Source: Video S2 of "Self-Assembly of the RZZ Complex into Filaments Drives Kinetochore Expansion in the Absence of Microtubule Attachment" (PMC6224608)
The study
The authors use cultured human cells, early C. elegans embryos and purified proteins to study the Rod-Zw10-Zwilch (RZZ) complex, a component of the outer kinetochore, and its possible role in the known enlargement of kinetochores that lack attached microtubules.

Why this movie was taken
To follow the ROD-1 subunit live during embryonic divisions. It shows AB-lineage cells going through mitosis in an eight-cell C. elegans embryo, with no nocodazole. Green is GFP::ROD-1, with GFP inserted at the endogenous rod-1 gene; magenta is transgene-encoded mCherry::histone H2B, which labels chromosomes. C. elegans chromosomes are holocentric (kinetochores run along their length). Single panel, spinning disk confocal at 20°C; the methods give z-stacks of 12 planes 1 µm apart, but whether the movie is a projection is not stated. Frames are 20 s apart; no clock is printed. Scale bar 5 µm.

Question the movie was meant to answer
Where is GFP::ROD-1 at each stage of the division, and does its distribution or form change over time?

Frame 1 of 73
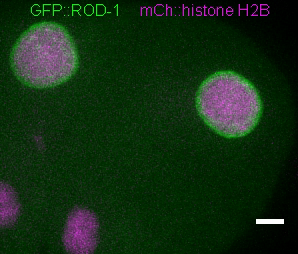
The cells here are early embryonic blastomeres preparing to divide. Their spindles must capture every chromosome, and in *C. elegans* the kinetochores that do this run along the whole length of each chromosome. ROD-1 is the large subunit of RZZ. In work on other systems and in worms, this outer kinetochore complex recruits Spindly and dynein and supports checkpoint signalling while microtubules are missing, then leaves as stable attachments form. RZZ may also build the enlarged outer layer of unattached kinetochores, so the movie asks where ROD-1 goes, and in what form, when spindles are left intact.

The two large nuclei, presumably of AB cells, are still intact and before nuclear envelope breakdown. Histone H2B fills each one diffusely, with no clearly resolved condensed chromosomes, which fits interphase or very early prophase. ROD-1 is concentrated in a continuous rim at the nuclear envelope, with weaker signal mixed into the nucleoplasm and a faint, even pool in the cytoplasm. No kinetochore lines or separate ROD-1 structures are visible yet. The rim probably reflects association with the envelope or its pores, but the frame cannot identify the partner.

Two smaller nuclei lack this rim, perhaps because their cells are at an earlier cell-cycle stage or because they lie out of focus.

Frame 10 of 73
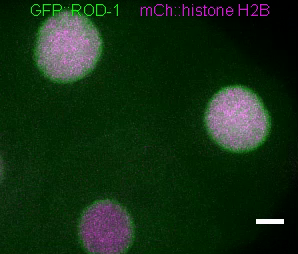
ROD-1 is building up inside the AB nuclei while their envelopes are still intact. Over about three minutes, the nucleoplasmic ROD-1 signal rises until it blends with the histone, and the once sharp rim fades into that interior, most of the change coming in the second half. Nuclear import before envelope breakdown probably drives this, with some ROD-1 perhaps released from the envelope. A tilt in focus could soften the rim, but both nuclei change together while keeping their size, and bleaching would not raise the interior signal. Import would place RZZ near the chromosomes before microtubules reach them.

H2B is still diffuse or faintly mottled, so condensation is at most beginning, and ROD-1 forms no kinetochore lines.

The smaller nucleus now shows a larger cross-section and a faint rim but little internal ROD-1. Focus explains part of its earlier bare look, and its cell probably also lags in the cycle.

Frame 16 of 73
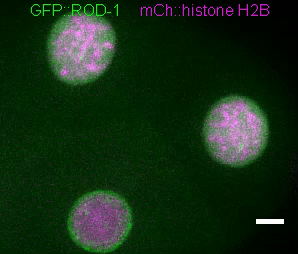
The two AB nuclei have entered prophase and are condensing their chromosomes while still holding a concentrated pool of ROD-1, whose rise has levelled off. Over two minutes, H2B gathers from a fine mottle into coarse clumps and short rods, gradually and at a similar pace in both nuclei. ROD-1 fills the spaces between them, so most of it is probably soluble rather than chromosome-bound. The nuclei stay round, with ROD-1 far above the cytoplasmic level, so the envelope still seems to work as a barrier. A faint ROD-1-rich streak in one nucleus could be an early kinetochore line, but it is barely above the background.

The third nucleus has gained a sharper ROD-1 rim and some peripheral internal signal, while its H2B remains diffuse. Refocusing may contribute, but it now resembles the AB nuclei at the start, supporting a cell-cycle lag.

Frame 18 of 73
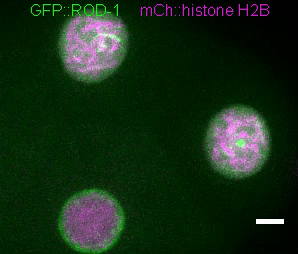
Soluble ROD-1 has begun to assemble into discrete, dense structures inside the two prophase nuclei. Over 40 seconds, one nucleus first shows a thin, straight ROD-1 line about 3 µm long and a spot near its edge, then a compact focus in a gap in the chromatin. The other now holds a curved strand of about 5 µm with brighter patches nearby. The focus contains little H2B, and neither strand clearly follows a chromosome, so free filaments or bundles of RZZ, perhaps self-assembling as ROD-1 becomes concentrated, now seem likelier than the kinetochore line suggested earlier. Kinetochore-linked assembly remains possible.

The focus could be a bundle seen end-on or a coiled filament; nuclear movement or a focus shift could exchange one structure for another, so growth or conversion is unproven. Abundant diffuse ROD-1 remains in both nuclei, which still look enclosed, so assembly apparently precedes envelope breakdown. The lagging nucleus keeps its rim and diffuse H2B, without comparable strands, linking assembly to prophase.

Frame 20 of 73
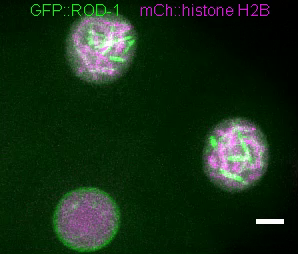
ROD-1 is assembling rapidly into thick rods inside both AB nuclei, before their envelopes have visibly broken down. In 40 seconds, each nucleus goes from one strand or focus to several mostly straight rods, roughly 2-5 µm long and pointing in different directions. Few, thick rods suggest that RZZ nucleates and then elongates or bundles cooperatively once imported ROD-1 is concentrated enough, perhaps helped by a mitotic modification. The rods rearrange too much between frames to trace individually, so tumbling and focus contribute to their changing outlines, but both nuclei gain rods together. The earlier compact focus may have been one seen end-on.

Several rods, especially near the nuclear edge, contain little H2B, which strengthens the case for free polymers over kinetochore lines; others overlap chromatin and could touch it. Diffuse ROD-1 at the nuclear periphery looks somewhat weaker, as if rods are drawing on the soluble pool.

The lagging nucleus keeps its rim and uncondensed H2B, gaining internal ROD-1 with faint spots but no rods.

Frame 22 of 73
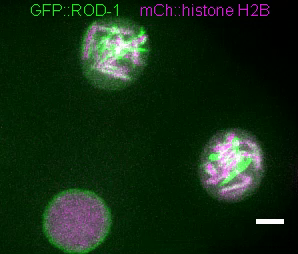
ROD-1 rods keep growing or bundling while the chromosomes condense into distinct bars. In 40 seconds, one AB nucleus goes from separate rods to a wedge-shaped body nearly 7 µm long and over 1 µm wide at its broad end; in the other, rods cross and converge into a meshwork, with tips reaching the nuclear edge. Lateral joining of RZZ polymers probably adds to end growth, although rotation and overlapping rods could exaggerate the thickening.

The wedge contains almost no H2B, so it is not simply kinetochore coating. ROD-1 also runs alongside some chromosome bars, perhaps an early kinetochore-bound pool beside the free polymer.

A chromosome-free cap in one nucleus still holds diffuse ROD-1 well above the cytoplasmic level behind a round boundary. In such chromosome-free zones of both nuclei, however, the unbound H2B haze has begun to fall, by roughly a fifth to a third, while ROD-1 barely changes. Either the last free histone is joining chromosomes or the envelope is starting to leak, with the larger ROD-1 complex still held back.

The lagging nucleus has lost its faint spots, so they were not a lasting start of assembly, or they left focus.

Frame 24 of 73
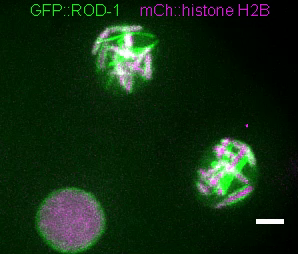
The nuclear envelopes of both AB cells have probably become permeable, and the ROD-1 polymers survive it. The haze of unbound H2B between the chromosomes, already declining, loses more than half its level within 20 seconds in both nuclei, too abruptly for further condensation to be the likely cause. Diffuse ROD-1 stays behind a still roughly round boundary, almost unchanged in one nucleus and down by only about a fifth in the other. Remnant envelope surrounds the spindle in worm embryos, whose mitosis is semi-open (PMC10355831); it may hold back the large RZZ complex longer than free histone.

The rods therefore do not need a sealed nucleus to persist. In one cell they now form long, gently bowed strands that meet at a point on the nuclear edge; incoming microtubules or the remaining envelope might be bending or gathering them, but neither is labelled. In the other, the thick bodies remain between chromosomes.

ROD-1 also lines both long sides of a single chromosome bar, as two tracks a little over 1 µm apart with the H2B peak between them. Paired sister kinetochores of a holocentric chromosome should look like this, which strengthens the case for a separate kinetochore pool.

The lagging nucleus remains uncondensed and keeps its rim.

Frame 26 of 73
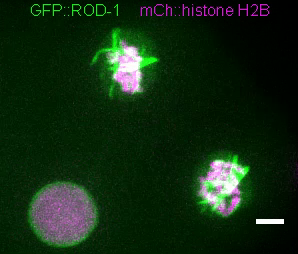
Spindle microtubules are probably now capturing the AB chromosomes and gathering them inward, but the ROD-1 polymers do not compact with them. In one cell, chromosome bars spread around the nuclear edge collapse into a central mass within 20 seconds, then tighten into an elongated cluster resembling an early metaphase plate. The other cell lags by about one frame: its bars stay peripheral, then draw into a looser cluster. Such abrupt inward movement strengthens the case for microtubule access after envelope breakdown.

ROD-1 rods now project several micrometres beyond the chromatin, including a tapered wedge and a hooked strand. These projections contain little or no H2B, so they cannot simply be kinetochore coating, although their bases could be attached to chromosomes. Dynein bound through Spindly might pull some outward, but the rods point several ways and may simply be too long to fit.

Diffuse ROD-1 persists as a fading halo, perhaps held by membrane remnants. The lagging nucleus keeps its rim and uncondensed H2B, but its interior is slowly filling with ROD-1, as the AB nuclei did before prophase.

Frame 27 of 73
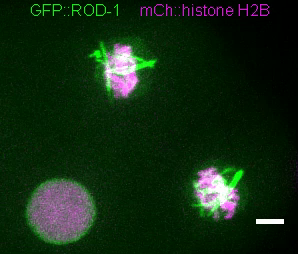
The second AB cell is now gathering its chromosomes, while its ROD-1 polymers stay behind. Within 20 seconds, chromatin withdraws from around a thick rod, leaving about 4 µm of it and a thinner, curved strand nearly free of H2B. The rod stays straight as the chromosomes move, so it is probably a stiff bundle. Its base still meets ROD-1-rich chromatin, so it could be anchored at a kinetochore even though most of its length is not kinetochore coating.

In the more advanced cell, the plate-like mass holds together while the polymers around it rearrange. The wedge now looks like two strands converging at a tip, which favours bundling; a straight strand of 8-9 µm lies along the chromatin edge, and a compact clump sits where the hooked strand was. Microtubule or dynein forces could reorient them, but rotation through focus could do the same.

The diffuse ROD-1 halo remains weak, and the lagging nucleus still has its rim and uncondensed H2B.

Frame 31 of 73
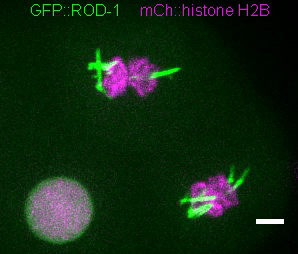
Both AB cells have entered anaphase, and their ROD-1 polymers are being shared between the two spindle ends. The first cell holds a compact plate for about 40 seconds, then its chromatin loosens and parts into two masses within the next 40; the second is just beginning to split. Chromatid separation comes about 150-160 seconds after the H2B haze dispersed, close to the 143 seconds from envelope breakdown to anaphase reported for 16-32-cell embryos (PMC5818066), so the polymers cause no obvious delay.

As the plates form, broad ROD-1 signal on the chromatin and the remaining halo disappear, leaving discrete rods. Kinetochore ROD-1 likewise falls to about 30% of its peak by anaphase onset in one-cell embryos, though poleward streaming of checkpoint proteins was not seen there, so dynein stripping is unproven in worms (PMC5818066). The polymers are evidently much more stable than the kinetochore pool.

In the first cell, a cross-shaped cluster and a straight rod move outward on opposite sides. The cluster already mostly clears the plate before separation, so chromatid motion alone may not explain it; dynein-driven poleward transport is plausible. In the second, a line spanning the chromatin gives way to separate rod groups, through sliding, breakage or loss of focus.

The lagging nucleus has now filled with ROD-1 until its interior matches the rim, the same uptake seen earlier in the AB nuclei, while its chromatin stays uncondensed.

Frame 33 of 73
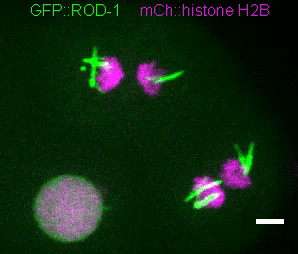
Both AB cells are separating their sister chromatids, and each spindle end keeps its own ROD-1 polymers. In the first cell, the chromatin masses go from touching to about 2.5 µm apart in 40 seconds. At one end the chromatids gain about 1 µm on the straight rod, and the mass now flares around the rod's inner end; at the other, the cross-shaped cluster stays about 2.6 µm ahead of its mass. The straight rod is therefore probably held near the pole, perhaps by dynein, but the cluster could equally be pole-bound or moving with its chromatids.

The second cell has now split too. Two rods cross one mass and swing into line with the separation axis, suggesting that spindle forces orient them, while a V-shaped pair points outward from the other. No rod bridges the two masses.

Rods of roughly 6-7 µm persist without clear shortening, so anaphase onset does not immediately dissolve them. One dot beside the cross-shaped cluster could be a fragment or a rod leaving focus. The lagging nucleus is still uncondensed.

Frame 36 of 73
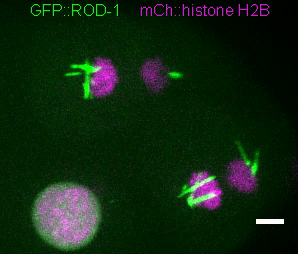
Both AB cells are moving further through anaphase, and the ROD-1 polymers outlast close contact with chromatin. In the first cell, the gap between chromatin masses widens from about 2.5 to 4 µm over a minute. Both masses round up and dim, suggesting early decondensation, although the dimmer one may also be leaving focus. Its rod loses visible overlap with chromatin within 20-40 seconds while its outer end stays near the pole, favouring a polar hold over chromosome anchoring. The rod then looks only about 2.5 µm long but remains bright, so tilting is as plausible as disassembly, and a tilt could also account for part of the lost overlap.

At the opposite end, the dot gives way to a short rod, so it was probably a rod seen nearly end-on rather than a fragment. The second cell's masses are now separated too; its V-shaped pair splays apart, while two long rods still cross the other mass.

The lagging nucleus, already filled with ROD-1 at a now steady level, shows coarser H2B patches, so it is probably entering prophase, still without rods.

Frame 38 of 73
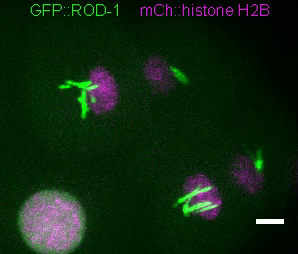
The first AB cell is probably moving from anaphase into telophase, with its ROD-1 polymers still intact. Over 40 seconds, its better-focused chromatin mass lengthens from about 7 to 8.5 µm while H2B becomes dimmer and more even, as expected if chromatin is decondensing. The masses are still separating at about 2 µm per minute, their gap widening from 4 to 5.5 µm, so decondensation begins while the spindle is still pulling them apart. The short polar rod swings obliquely and now measures about 4 µm, which favours tilting over the disassembly considered earlier.

The branched cluster at the opposite pole shifts along with its chromatin mass, so both may be held near the same centrosome or reforming envelope. A small ROD-1 spot at the chromatin edge persists, perhaps a rod seen end-on.

In the second cell, rods still cross one mass as its gap opens to about 3 µm, while one arm of the V-shaped pair fades almost completely. Its chromatin dims too, so focus could explain that loss as well as dissolution.

The lagging nucleus has no rods, and its H2B clumps have not clearly progressed.

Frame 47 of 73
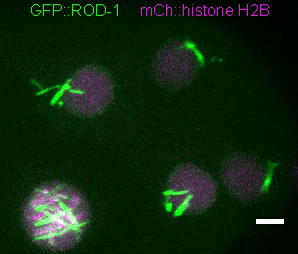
The lagging cell now repeats the AB sequence, assembling ROD-1 polymers inside its own prophase nucleus. A faint streak appears within the first 20 seconds, several rods lie near the nuclear edge 40 seconds later, and a crossing network with strands up to 9-10 µm long follows. H2B condenses into clumps as the diffuse ROD-1 between rods falls by a quarter to a half, consistent with polymers consuming the soluble pool. The nucleus remains round with most of its H2B haze, so the envelope is probably intact. Assembly therefore follows each cell's own cycle, starting about seven minutes after it did in the AB nuclei.

The AB daughters have meanwhile formed round nuclei, 8-9 µm across, with dim, even H2B. Their inherited rods persist mostly outside on the polar side, probably excluded by reforming envelopes, though some overlap nuclei. One rod bows along a nuclear edge, suggesting some flexibility. Small separate pieces beside it could be fragments or rods leaving focus. In the two better-focused daughters the total rod signal has dropped by about a quarter to a third, so slow dissolution may be starting, although focus could contribute.

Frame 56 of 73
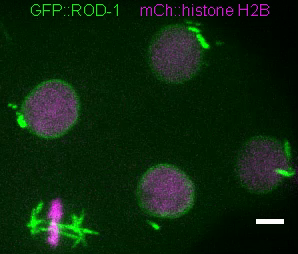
The AB daughters are returning to interphase and dismantling their inherited ROD-1 polymers, while the lagging cell carries its own into metaphase. The daughter nuclei swell to about 9-10 µm and regain a ROD-1 rim at the envelope. In one daughter the rod signal more than halves gradually over three minutes, leaving a compact clump and a broken strand, which favours disassembly, perhaps through reversal of mitotic phosphorylation. In another, the rods overlapping the nucleus vanish between two frames, within 20 seconds, leaving a short piece outside; so abrupt a loss more likely means they left the focal plane as the nucleus shifted. A third daughter's rod looks segmented, while the fourth still has two rods. Released ROD-1 may help refill the rim.

In the lagging cell, the unbound H2B haze disperses first, suggesting envelope permeabilization, then chromosomes gather over about a minute into a tight plate. Broad ROD-1 signal leaves the chromatin as polymers sort into branched clusters about 4 µm to either side, with some strands still crossing the plate. This sorting precedes chromatid separation, strengthening the case for poleward transport, probably by dynein.

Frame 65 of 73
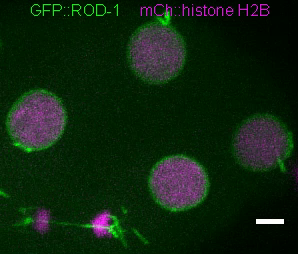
The former lagging cell is in anaphase, and one ROD-1 strand stays stretched between its separating chromosomes. The plate holds until about two minutes ago, then splits within 20 seconds, about 220 seconds after the H2B haze dispersed, roughly a minute longer than in the AB cells. The chromatin masses next move from roughly 7 to 10 µm apart in 40 seconds, then gain only another micron as separation slows. Over the same two minutes the polar ROD-1 clusters move from about 9 to 15.5 µm apart, and each mass also closes on its cluster. That is what pole-bound clusters should do while chromatids approach the poles and the spindle elongates.

The strand, which already crossed the plate, runs through or over both masses toward the polar clusters and grows thinner and fainter across a gap of over 7 µm. Opposing polar pulls on a bundle whose filaments slide apart could explain this; stretching is also possible. Unlike in the AB cells, a polymer bridges the gap, yet it does not stop segregation. A rod beyond one polar cluster now looks detached, perhaps broken free.

In the AB daughters, the inherited rods have mostly become thin, dim pieces against an increasingly clear envelope rim, supporting gradual disassembly over minutes. One daughter's thick clump vanishes, then a weaker strand appears on its envelope, so focus accounts for some losses.

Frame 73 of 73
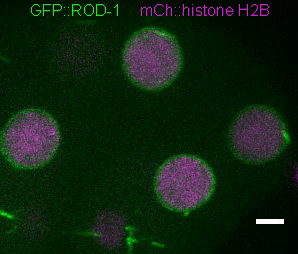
The former lagging cell has probably entered telophase, and its ROD-1 bridge no longer spans the division. Over about 160 seconds, the better-focused chromatin mass swells from roughly 4-5 to 6-7 µm and dims, as expected for decondensing chromatin in a reforming nucleus. The bridge thins first, then its middle disappears after about 80-100 seconds, leaving a segment nearly 4 µm long on that mass's inner side. Breakage, completed filament sliding or local disassembly could explain this; focus could too, since the sister mass and its rods fade together.

The polar cluster survives as a compact, branched body just outside the chromatin, so polymers again outlast anaphase.

In the AB daughters, small ROD-1 pieces still cling to the envelope or lie near it, but several come and go with focus, so the movie ends before clearance is complete. The nuclei keep their rims and form no new internal rods, which fits assembly restricted to mitotic entry, followed by slow disassembly in interphase.

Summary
RZZ alternates between soluble, envelope-associated, chromosome-associated and polymeric pools as each cell cycles. At 0:00, ROD-1 rims the interphase AB nuclei. It then accumulates inside them, and between about 5:20 and 6:20, during prophase, it assembles into strands and thick rods as chromatin condenses. The unbound H2B haze disperses near 7:20, suggesting envelope permeabilization, but the rods survive and much diffuse ROD-1 lingers for another minute. Chromosomes gather by 8:40, and broad ROD-1 signal leaves the chromatin as plates form, probably as kinetochores attach. Polymers collect toward the poles, persist through anaphase (from about 9:40) and telophase, and pass to the daughters. There they remain mostly outside the new nuclei and dwindle over several minutes from about 14:00, while the envelope rim returns. A third cell repeats the sequence about seven minutes later: its nucleus fills by 9:40, rods appear from 12:40, a plate by 18:20 and anaphase near 19:40. Assembly therefore follows each cell's own cycle. Cooperative RZZ self-assembly, then dynein-driven transport, is the likely mechanism, but this movie does not test it.

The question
The movie answers this clearly for the overall sequence, partly for the kinetochore pool. ROD-1 goes from interphase rim (frame 1) to diffuse nuclear pool (frames 10-16), intranuclear rods (frames 18-22), chromosome-associated signal plus free polymers (frames 24-27), polar rods (frames 31-38) and shrinking remnants beside rimmed nuclei (frames 56-73). Its form therefore changes from soluble to filamentous and largely back, without nocodazole. Rods projecting beyond chromatin (frame 27) cannot be simple kinetochore coating. The two ROD-1 tracks flanking a chromosome bar in frame 24 look like paired holocentric kinetochores, and the companion GFP::ROD-1 movie shows chromosome-like lines without free rods at the two-cell stage; a kinetochore marker would settle it. The movie cannot show whether the polymers contain Zw10 and Zwilch, whether GFP promotes assembly, or whether they relate to kinetochore enlargement.

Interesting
1. Rods appear only at mitotic entry, after nuclear ROD-1 rises, and diffuse signal weakens as they grow. A concentration threshold, a mitotic kinase, or both could trigger assembly. In the companion movie, nuclear ROD-1 at mitotic entry is about twice as high in eight-cell AB nuclei, which form rods, as in two-cell nuclei and four-cell AB nuclei, which do not. One other four-cell nucleus comes close to the eight-cell level yet shows only chromosome-like bars, so concentration may not suffice. In humans MPS1 phosphorylates ROD to start polymerization (PMC10711656), but worms lack Mps1 (PMC3094359). ROD-1 without its N-terminal β-propeller makes cytoplasmic filaments even beside interphase nuclei in another movie of the study, so that domain may normally restrain assembly. The timing is well supported, because three nuclei show it; the trigger is a guess. Test by lowering ROD-1 dose, blocking import, and inhibiting worm mitotic kinases such as PLK-1.

2. Polymers move toward both poles before chromatids separate, and in the third cell the polar clusters move apart as the spindle would elongate, with one strand bridging anaphase without stopping segregation. Dynein may pull bundles whose filaments slide. Polar sorting is fairly certain, the motor is not, especially as poleward streaming of checkpoint proteins was not seen in one-cell worm embryos (PMC5818066). Test by depleting Spindly or dynein partially, imaging tubulin and centrosomes, and photobleaching marks on a bridge.

3. Rods outlast kinetochore release but dwindle in interphase daughters, suggesting slow disassembly, perhaps by phosphatases, that may resupply the rim. Moderately sure: the companion movie shows the same shrinkage before the next prophase, but here focus hides some rods and some losses are abrupt. Test with full-volume imaging, phosphatase depletion, and photoconvertible ROD-1 to see whether rod material reaches the envelope.

